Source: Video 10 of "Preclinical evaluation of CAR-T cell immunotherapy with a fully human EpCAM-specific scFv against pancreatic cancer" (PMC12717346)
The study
The authors make human CAR-T cells that recognise EpCAM, with a CD28 (28 CAR) or 4-1BB (BB CAR) costimulatory domain, and test them on pancreatic cancer cells, spheroids, organoids and mouse xenografts.

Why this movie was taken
It belongs to the spheroid co-culture assays. Human BxPC-3 pancreatic cancer cells (EpCAM positive) express GFP (green), and GFP intensity is used as a measure of these target cells. The spheroid is probably mixed 5:1 with EpCAM-negative hTERT-HPNE cells, whose red channel would not be shown here; a BxPC-3-only spheroid is possible. Unlabelled human T cells were added, probably four per target cell; whether 28 CAR, BB CAR or untransduced control is unsure. Single panel, bright field plus green, Incucyte imaging every 4 h for 3 days; printed clock. Scale bar 600 µm.

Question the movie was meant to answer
What happens to the green tumour cells and the spheroid over three days with these T cells, and where are the surrounding cells over time?

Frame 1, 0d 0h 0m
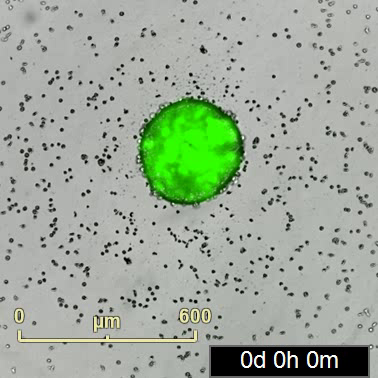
BxPC-3 pancreatic cancer cells have packed into a compact spheroid about 355 µm across, and its smooth, tightly bounded edge fits cells held together by strong cell-cell adhesion. The cancer cells make GFP, which stays in the cytoplasm while the membrane is intact, so the signal reports living target cells. It is strong through most of the spheroid; the dimmer patches probably reflect uneven expression and depth. No second-label (HPNE) signal is present, and the order and look of the companion movies suggest a spheroid of BxPC-3 cells alone.

The small, unlabelled cells scattered around it are most likely the added human T cells. Most lie singly or in small groups well away from the tumour, while some small round cells already sit on its rim, though a few of these could be loose spheroid cells.

A CAR-T cell must touch its target: its scFv binds EpCAM, and CD3ζ with CD28 or 4-1BB signalling typically drives perforin and granzyme release, cytokine secretion and, later, proliferation. In a spheroid, T cells must first reach the surface and then work inward. The experiment tests whether they do so and whether GFP is lost as a result. Right now the tumour is intact, with no visible breach, so this is the baseline before any evident killing. The T cells are not named on the movie; its place in the series makes 28 CAR-T cells at about two per target most likely.

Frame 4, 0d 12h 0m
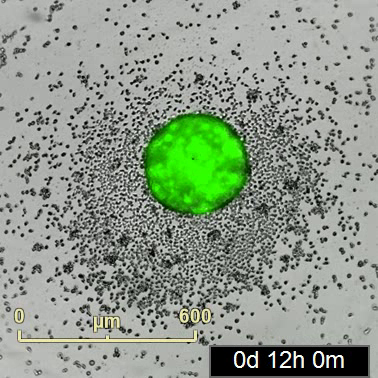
The T cells have gathered around the tumour but have not yet visibly harmed it. Thousands of small cells formed a dense carpet around the spheroid within the first 4 h, far too fast for division, so most probably sank from suspension and collected in the curved well bottom. T cells that spare the tumour form the same kind of carpet in the companion control movies, so gathering here does not show attraction to EpCAM. The scattered cells in my first note were therefore only a small part of the T-cell load.

The carpet already holds a few clumps at 4 h. From 4 to 12 h it loosens: its sharp outer edge turns ragged, the sparse strip beside the tumour fills in, and more small clumps appear. This fits crawling T cells that adhere to one another. Clumping is common in activated T cells, and some control T cells clump too, so it is not proof that the CAR has engaged EpCAM.

The BxPC-3 spheroid remains about 360 µm across with a smooth edge, and its summed GFP is unchanged from the start, so there is no sign of widespread target-cell lysis. Contact and early signalling may be under way at its rim, but any killing is too limited to see here.

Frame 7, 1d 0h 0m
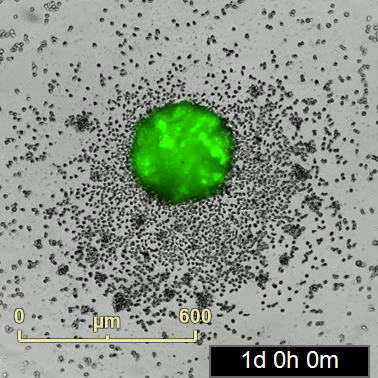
The BxPC-3 cells are now losing GFP, the first sign that the tumour is under attack. The broad, very bright centre shrinks by 16 h and breaks into separate bright patches by 20 h; by 24 h summed GFP is down by about a fifth and one sector of the rim is distinctly dark. GFP is usually long-lived, so a loss this fast probably means it is leaking from dying cells as T cells perforate their membranes. In companion wells whose T cells spare the tumour, GFP is back at or above its starting level by 24 h under the same imaging, which argues against core hypoxia, bleaching or medium as the main cause. Central dimming need not mean deep infiltration, because the signal sums the spheroid's depth and could fall through killing on its upper or lower surface.

T cells crowd the rim, which becomes rougher and slightly angular, as if surface cells were loosening. The spheroid still measures about 360 µm, so its adhesion largely holds and dead cells may remain in place. Farther out, T cells gather into fewer, larger clumps, but they show no clear expansion in number. The spared companion tumours, probably given untransduced T cells, suggest the loss needs the CAR, although the labels of these wells are inferred.

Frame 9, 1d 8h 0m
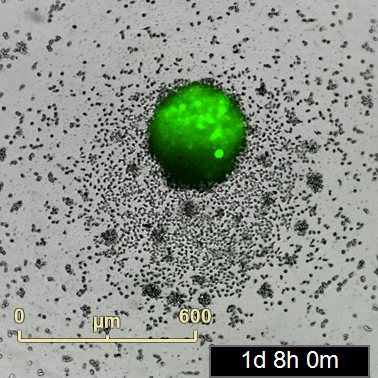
The loss of BxPC-3 GFP is becoming strongly one-sided. The small dark sector at the rim spreads by 28 h, and by 32 h it covers roughly a third of the tumour, on the side facing the densest T cells, where GFP is less than a third as strong as on the opposite side. Just outside the tumour, T cells cover nearly three times as much area on the dark side as on the bright one. This supports local T-cell killing with GFP leaking from perforated cells, since core hypoxia alone should not produce such asymmetry. T cells layered over that side could hide some signal, but a companion tumour spared by similarly lopsided T cells stays evenly bright, so layering is probably a minor effect.

The spheroid has also travelled about 70 µm relative to the surrounding cells, away from this dense side. Its bright patches shift within it, so it may be rolling, perhaps pushed by T cells; rotation could then exaggerate the asymmetry. One round, very bright spot remains, probably a rounded cell or tight cluster that still holds its GFP.

The dark side is ragged and studded with T cells, yet the spheroid stays near 360 µm, so dying cells are probably still held in place. Outside it, T-cell clumps persist and become more compact, while some loosen or merge, without obvious expansion.

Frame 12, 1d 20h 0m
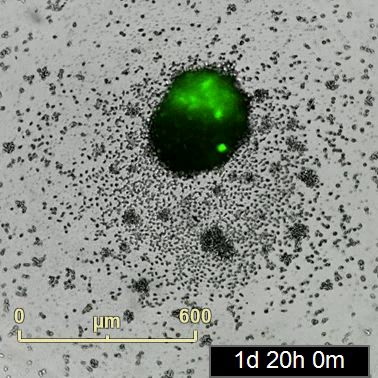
The loss of BxPC-3 GFP now advances through the tumour like a front. Starting from the side facing the dense T cells, darkness covers about half the spheroid by 40 h and about 60% by 44 h, when only a quarter of the starting GFP remains. The cells beyond the boundary also dim, so rolling alone cannot explain the change. The pattern fits T cells killing neighbour after neighbour, although the frames cannot show whether they work inside the tumour or over its surface.

The GFP-positive part has narrowed, leaving the spheroid lopsided, and its patches have drawn away from the round bright spot, which still holds its GFP inside the dark zone. The mass is therefore probably deforming as well as rolling. Its average width is still about 360 µm, so dead cells and infiltrating T cells could fill the dark part.

T cells now also line the rim of the GFP-positive side. Outside, a T-cell clump about 120 µm long appears, probably by merging, which need not mean proliferation.

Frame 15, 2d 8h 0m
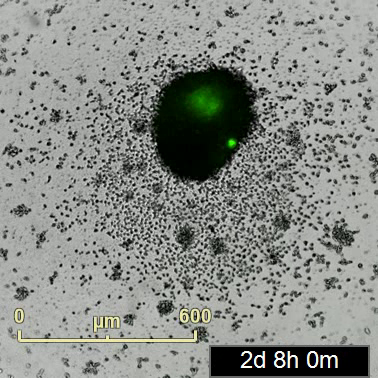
The surviving BxPC-3 cells are now hemmed in on all sides. GFP fades from the far rim by 48 h, and by 56 h only a dim patch about 130 µm wide remains, enclosed by dark tissue. The one-way front has become a convergence: loss now also closes in from the opposite surface, where T cells had already lined up. Survival inside rather than at the rim fits T cells working inward and argues against core hypoxia as the main cause. In another CAR-T spheroid system, labelled T cells sat at the rim at 12 h, had entered the outer layers by 24 h and reached the core by 48 h (PMC12839577); here the T cells are unlabelled, so entry remains an inference. The patch's soft outline suggests the survivors lie deep, though dark cells above them may hide some signal.

The spheroid has not shrunk: it is angular, roughly 340 by 410 µm with its fringe of T cells, so dead cells and infiltrating T cells probably still fill it. The round bright spot, about 25 µm across, now lies at the rim, probably a resistant cluster or dying cells with intact membranes.

The largest T-cell clump is no longer there as one mass by 48 h, so it was probably a transient aggregate; there is still no clear T-cell expansion.

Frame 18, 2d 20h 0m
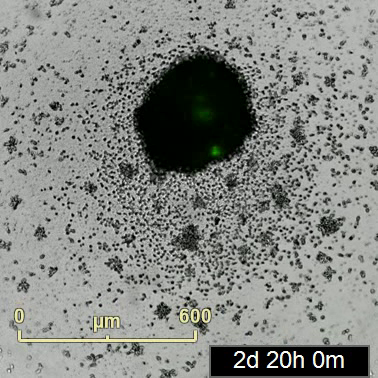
The T cells have left almost no detectable GFP in the BxPC-3 tumour, under 2% of the starting signal. The buried patch shrinks and fades at each step, with no recovery, and by 68 h only a faint glow about 70 µm wide remains, so the last inner survivors are probably dying. The bright spot, steady from 40 to 56 h, begins to dim by 60 h, loses its round outline by 64 h and has lost about 40% of its signal by 68 h. It still stands out as a compact cluster, so some of its cells may be dying or leaking while others, or membrane-bound remnants, keep their GFP.

The mass has meanwhile widened from about 370 to 405 µm, mostly between 60 and 64 h, so killing is not shrinking it. T cells entering and piling onto the rim, swelling, dead cells loosening their contacts and the mass flattening could all contribute. HER2 CAR-T cells also enlarged breast cancer spheroids, which those authors attributed possibly to swelling (PMC8744335). A thicker dark layer might also hide some GFP, so complete clearance is unproven.

Outside, T cells remain abundant and their clumps persist, without clear expansion.

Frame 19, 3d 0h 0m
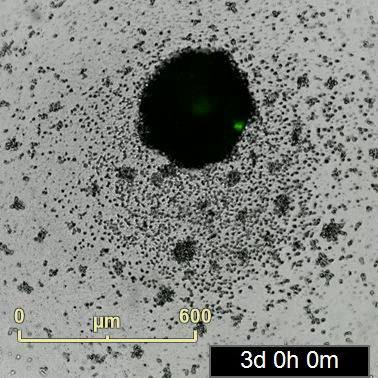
The T cells leave the BxPC-3 tumour with only about 1% of its starting GFP by day 3, although one small cluster still holds out. The buried central glow fades further without recovering, consistent with the last inner target cells dying and leaking GFP. The bright cluster stays compact and is at least as bright as at 68 h, now slightly two-lobed, though still well below its brightness before 60 h. It may hold surviving cells or membrane-bound remnants.

The cluster shifts about 40° around the rim while the central glow stays put and the flattened rim sector beside it turns too. The mass therefore probably rotates as one body, still held together after most GFP is gone, perhaps pushed by T cells or handling. It remains about 400 µm across but is rounder.

T cells still coat the rim and form clumps outside, without clear expansion. T-cell killing is the best explanation overall: in two companion wells with similar or greater T-cell numbers that spare the tumour, probably the untransduced controls, GFP ends 12 to 16% above its start. The loss is therefore not a simple effect of culture, imaging or T-cell crowding, and probably depends on the CAR.

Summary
BxPC-3 cells carry GFP in their cytoplasm, so losing it probably means their membranes have failed. T cells must touch EpCAM-positive targets to kill them by CAR signalling, which typically triggers perforin and granzyme release. At 0 h the tumour, probably BxPC-3 cells alone, is a smooth, GFP-bright spheroid about 355 µm across, with scattered T cells. Within 4 h most T cells have probably settled around it, as they also do in control wells. GFP holds through 12 h, then becomes dimmer and patchy, with one dark rim sector and a fifth of the signal gone by 24 h. That sector faces the densest T cells and spreads to about 60% of the spheroid by 44 h. Loss then closes in from the opposite side, leaving a dim inner patch at 56 h and only a faint glow and one bright cluster, about 1% of the starting signal, at 72 h. The mass stays whole and widens to about 400 µm, probably holding dead cells and T cells together. T cells form clumps outside without clear expansion.

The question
The movie largely answers it. The tumour cells lose nearly all detectable GFP over three days (compare 0 h, 24 h, 44 h, 56 h and 72 h), most probably because T cells kill them. The spheroid does not break apart; it turns dark, deforms, shifts and ends slightly larger. T cells collect around it by 4 h, densest on one side, line its rim and remain abundant at 72 h. In two companion wells, probably the untransduced controls, similar or larger T-cell crowds leave GFP 12 to 16% above its start, so crowding, bleaching and culture cannot explain the loss; it probably needs the CAR. The series order points to 28 CAR-T cells at two per target. A well with more T cells, probably BB CAR at four per target, goes dark by 44 h, as a dose effect would predict if the two CARs kill similarly. The movie cannot show whether T cells enter the tumour, and EpCAM dependence would need an EpCAM-negative target.

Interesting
1. GFP loss starts on one side and spreads before closing in from all around. Local T-cell density may set where killing begins, with neighbours attacked in turn. I am fairly sure: a companion well, probably BB CAR, also goes dark from its dense side, while a control tumour with equally lopsided T cells stays evenly bright. Rotation could exaggerate it. Labelled T cells, a caspase reporter and light-sheet imaging would test it.

2. One cluster, about 25 µm across at 56 h, is still visible at 72 h after losing about a third or more of its GFP from 60 h, while nearly everything else goes dark. It may have low EpCAM, resist perforin or be poorly reached, or be dead remnants. Its persistence is clear, its survival uncertain. Viability staining, EpCAM staining and regrowth after sorting would distinguish these.

3. The mass widens late, mostly between 60 and 64 h, after most GFP is gone, so tumour growth is an unlikely cause. Spared control tumours also enlarge by about 5 to 13%, but gradually and with rising GFP, and the faster-killed companion mass swells to about 520 µm. T-cell entry and piling, swelling or flattening of dead tissue could explain it; the cause is unknown. Sections stained for CD3 and cleaved caspase-3 would tell. Size is a poor measure of killing here, since dead and living tumours can end equally wide.

